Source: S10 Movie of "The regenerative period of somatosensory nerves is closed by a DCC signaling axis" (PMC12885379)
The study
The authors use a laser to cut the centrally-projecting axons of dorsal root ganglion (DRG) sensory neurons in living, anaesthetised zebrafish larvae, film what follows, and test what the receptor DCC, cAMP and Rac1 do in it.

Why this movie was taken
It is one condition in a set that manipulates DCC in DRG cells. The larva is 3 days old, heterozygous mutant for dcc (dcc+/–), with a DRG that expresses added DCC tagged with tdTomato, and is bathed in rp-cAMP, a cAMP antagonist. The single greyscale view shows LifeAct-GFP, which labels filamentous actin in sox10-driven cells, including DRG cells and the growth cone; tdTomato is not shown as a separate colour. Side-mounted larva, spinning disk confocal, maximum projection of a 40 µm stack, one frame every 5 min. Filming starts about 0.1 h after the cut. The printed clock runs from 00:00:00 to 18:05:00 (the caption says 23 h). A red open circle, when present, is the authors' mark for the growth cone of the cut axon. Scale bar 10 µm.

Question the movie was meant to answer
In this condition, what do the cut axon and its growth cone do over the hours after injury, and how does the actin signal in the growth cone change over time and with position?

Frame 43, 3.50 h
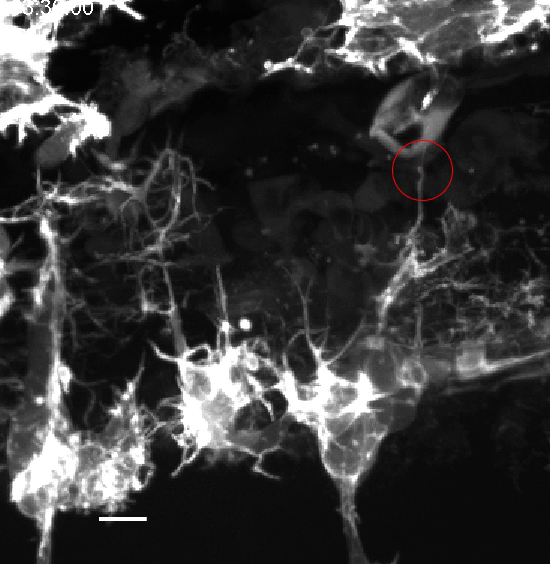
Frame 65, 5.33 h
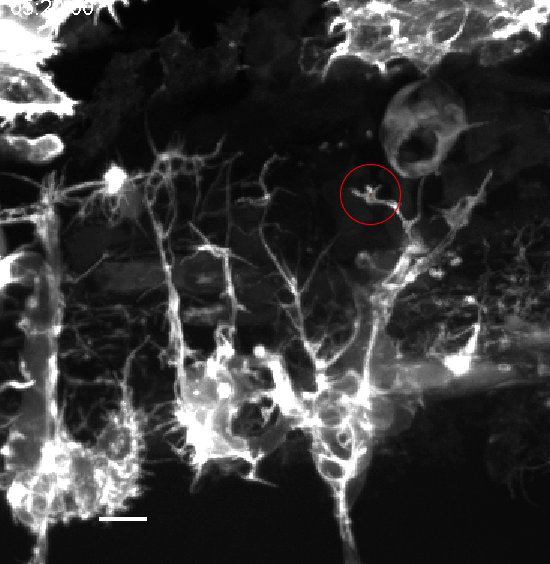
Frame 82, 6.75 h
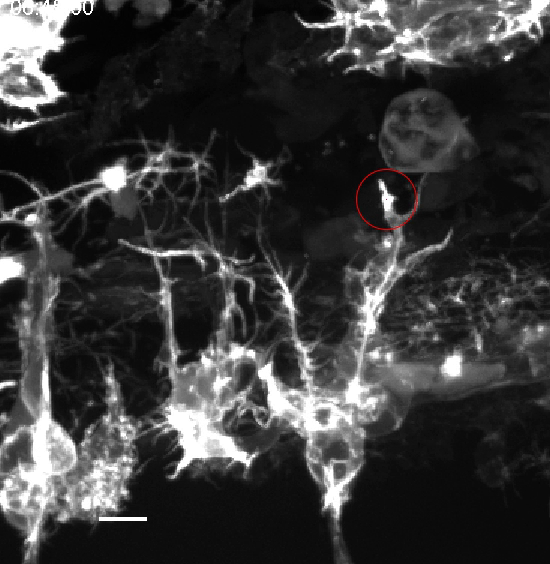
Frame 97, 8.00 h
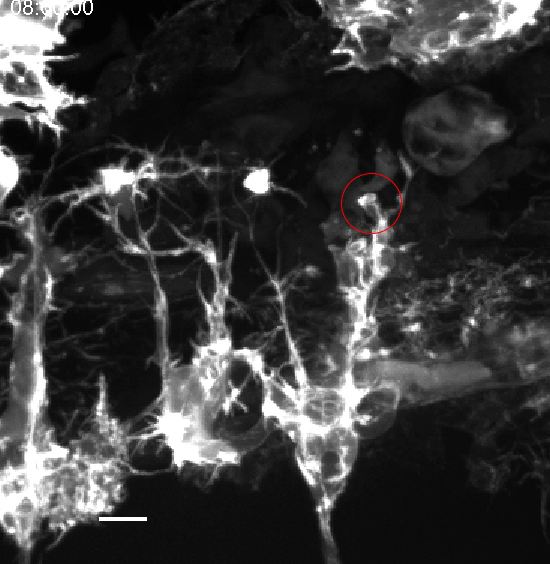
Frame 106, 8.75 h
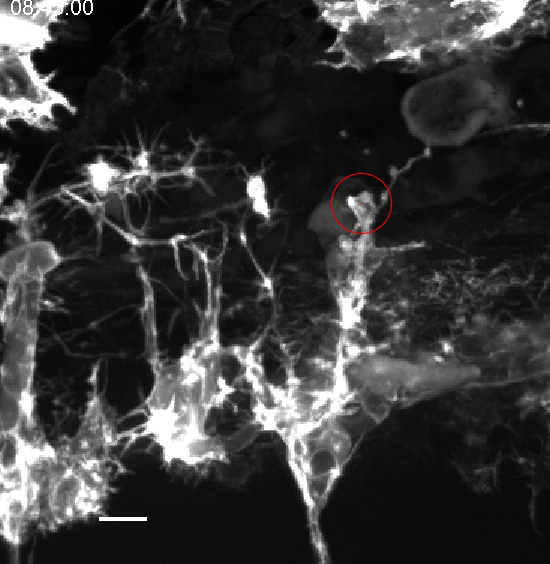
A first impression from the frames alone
Leader persists while a probable macrophage sits at its end, and shortens as that cell leaves. Seen: the leader's first dash ends at or under the faint cell (3.08–3.5 h). The re-extended leader bends around its edge and ends there for hours. The cell leaves at about 11.3 h and the leader is a stub by 12.4 h. At 7.75 h the leader also forks and shifts as the cell shifts. Inference: the cell could anchor, tow or trophically support the thin branch, or it could be clearing debris on the old route that both follow. Arrival of the opposite process at 10.5–11 h is a competing explanation for the shortening, because the two events nearly coincide.

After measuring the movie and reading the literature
Roaming round cell does not set branch length
In one film, a vacuole-filled roaming cell overlies a thin branch of a cut sensory axon for hours, but the branch retracts once while the cell stays, later reaches past it, and loses most of its length before the cell moves off, so the film does not support the idea that the cell holds the branch up.

Three tests that would settle this could not be run: there is no depth information, no lineage marker and no removal of the cell. What follows concerns one leader system, one cell and one larva.

After the cut, the axon sends up a thin leader where a rounded, vacuolated, mobile cell already sits. The first reader proposed that the leader lasts while the cell is at its end and shortens as it leaves. The overlap is real. The rule fails in both of the leader's extension episodes.

In the first, the leader reaches the cell's lower rim at 3.1-3.9 h, then shortens by 4.1-4.75 h, leaving a 4-8 um gap while the cell stays. In the second, it follows the right rim of the cell, which suggests contact, but at 5.6-6.3 h it reaches about 7 um beyond it. When the cell's left edge moves 7 um right at 6.9-7.6 h, the tip moves about 4 um the other way.

Shortening is gradual, from about 29 um at 7.4 h to 14.5 um at 11.2 h and 10 um at 12.4 h. About 81% (73-88%) of the loss precedes the clear gap at 11.25 h. Step movements of cell and tip are uncorrelated (rho -0.04). A simulated control shows the test would usually detect a tip following a quarter of the cell's movement, but not a tenth.

Some measurements go the other way. The steepest loss, -7.9 um/h on five points, falls at 10.6-11.25 h, as the opposite process meets the leader and the cell starts to move off. About 37% of the loss came after the last point before that meeting, so the opposite process may contribute. The rim-hugging remains unexplained without some interaction.

None of five other movies shows the same arrangement, three of them sampled sparsely. One, S12, has a partial match that I first missed: a leader reaches a faint, almost stationary cell and then fades or shortens with the cell in place. In S9 a thin leader persists about 6 h with no visible cell.

The authors' response describes repeated extension and retraction, and transient exploratory secondary projections; Fig 4G shows a transient extension. Leader loss is therefore ordinary. The cell is not discussed in the text or figures I could open. Vacuolated phagocytes at DRG root lesions are known, but this cell could equally be of sox10 lineage.

I conclude that the cell did not set this leader's length, with about 70% confidence. Deflection of its path is possible; touch, identity and cause are untested.

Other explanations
A. The cell anchors, tows or trophically supports the leader (about 8%). For: hours of overlap, rim-hugging, loss fastest just before the cell moves off. Against: the corrected points 1-5 and the coupling test.
B. The cell deflects the leader's path without setting its length (about 40%, compatible with best). For: curve matches rim, frames 60-84. Against: no z data; the leader crosses the cell in projection at 87-100.
C. The cell is clearing debris on the route (about 35%, compatible). For: vacuoles, bright inclusions at frames 17-43. Against: fragments near the stump are not clearly engulfed.
D. The opposite process contributes to shortening (about 25%). For: steepest loss at the meeting. Against: about 63% of the loss came before.
E. The cell nibbles or prunes the leader (about 7%). For: shortening under the cell. Against: no fragment seen entering it.
F. Identity: macrophage or microglia about 50%; sox10-lineage cell (neural crest, pigment or oligodendrocyte lineage) about 45%. Raised because sox10-driven LifeAct labels other roaming cells in S12 and a reviewer names neural crest precursors among the sox10 cells here.

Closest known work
Nearest opened: PMC6402705 (passages; Green, Nebiolo and Smith 2019). Same: larval DRG root lesion, vacuolated pu1+ macrophages and microglia at the site. Different: marked lineage; no leader-by-leader timing in passages read.
PMC3780720 (passages): leukocytes reach cut lateral line axons and clear debris; no leader anchoring in passages read.
PMC6996490 (passages): DRG root regeneration with LifeAct; phagocytes only in references.
PMC3324096: could not be opened; title only.
PMC6220182: search opening only; macrophages needed for spinal repair.
Left as new: only the description of one leader curving along and past one labelled roaming cell. No new rule.

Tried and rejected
No identical repeated frames (minimum mean difference 8.9). Drift: view slides about 11 um between frames 67 and 150; a fixed bright spot as reference gave the same gradual shortening. Opposite process as a detached piece of the leader: at frames 84-88 it has its own cone, about 13 um away. Failed outlines (83, 114, 118, 133, 144-150) excluded from correlation. Withdrawn from my first version: 'no comparable leader contact' in S12, and any claim that cell and tip are fully uncoupled.

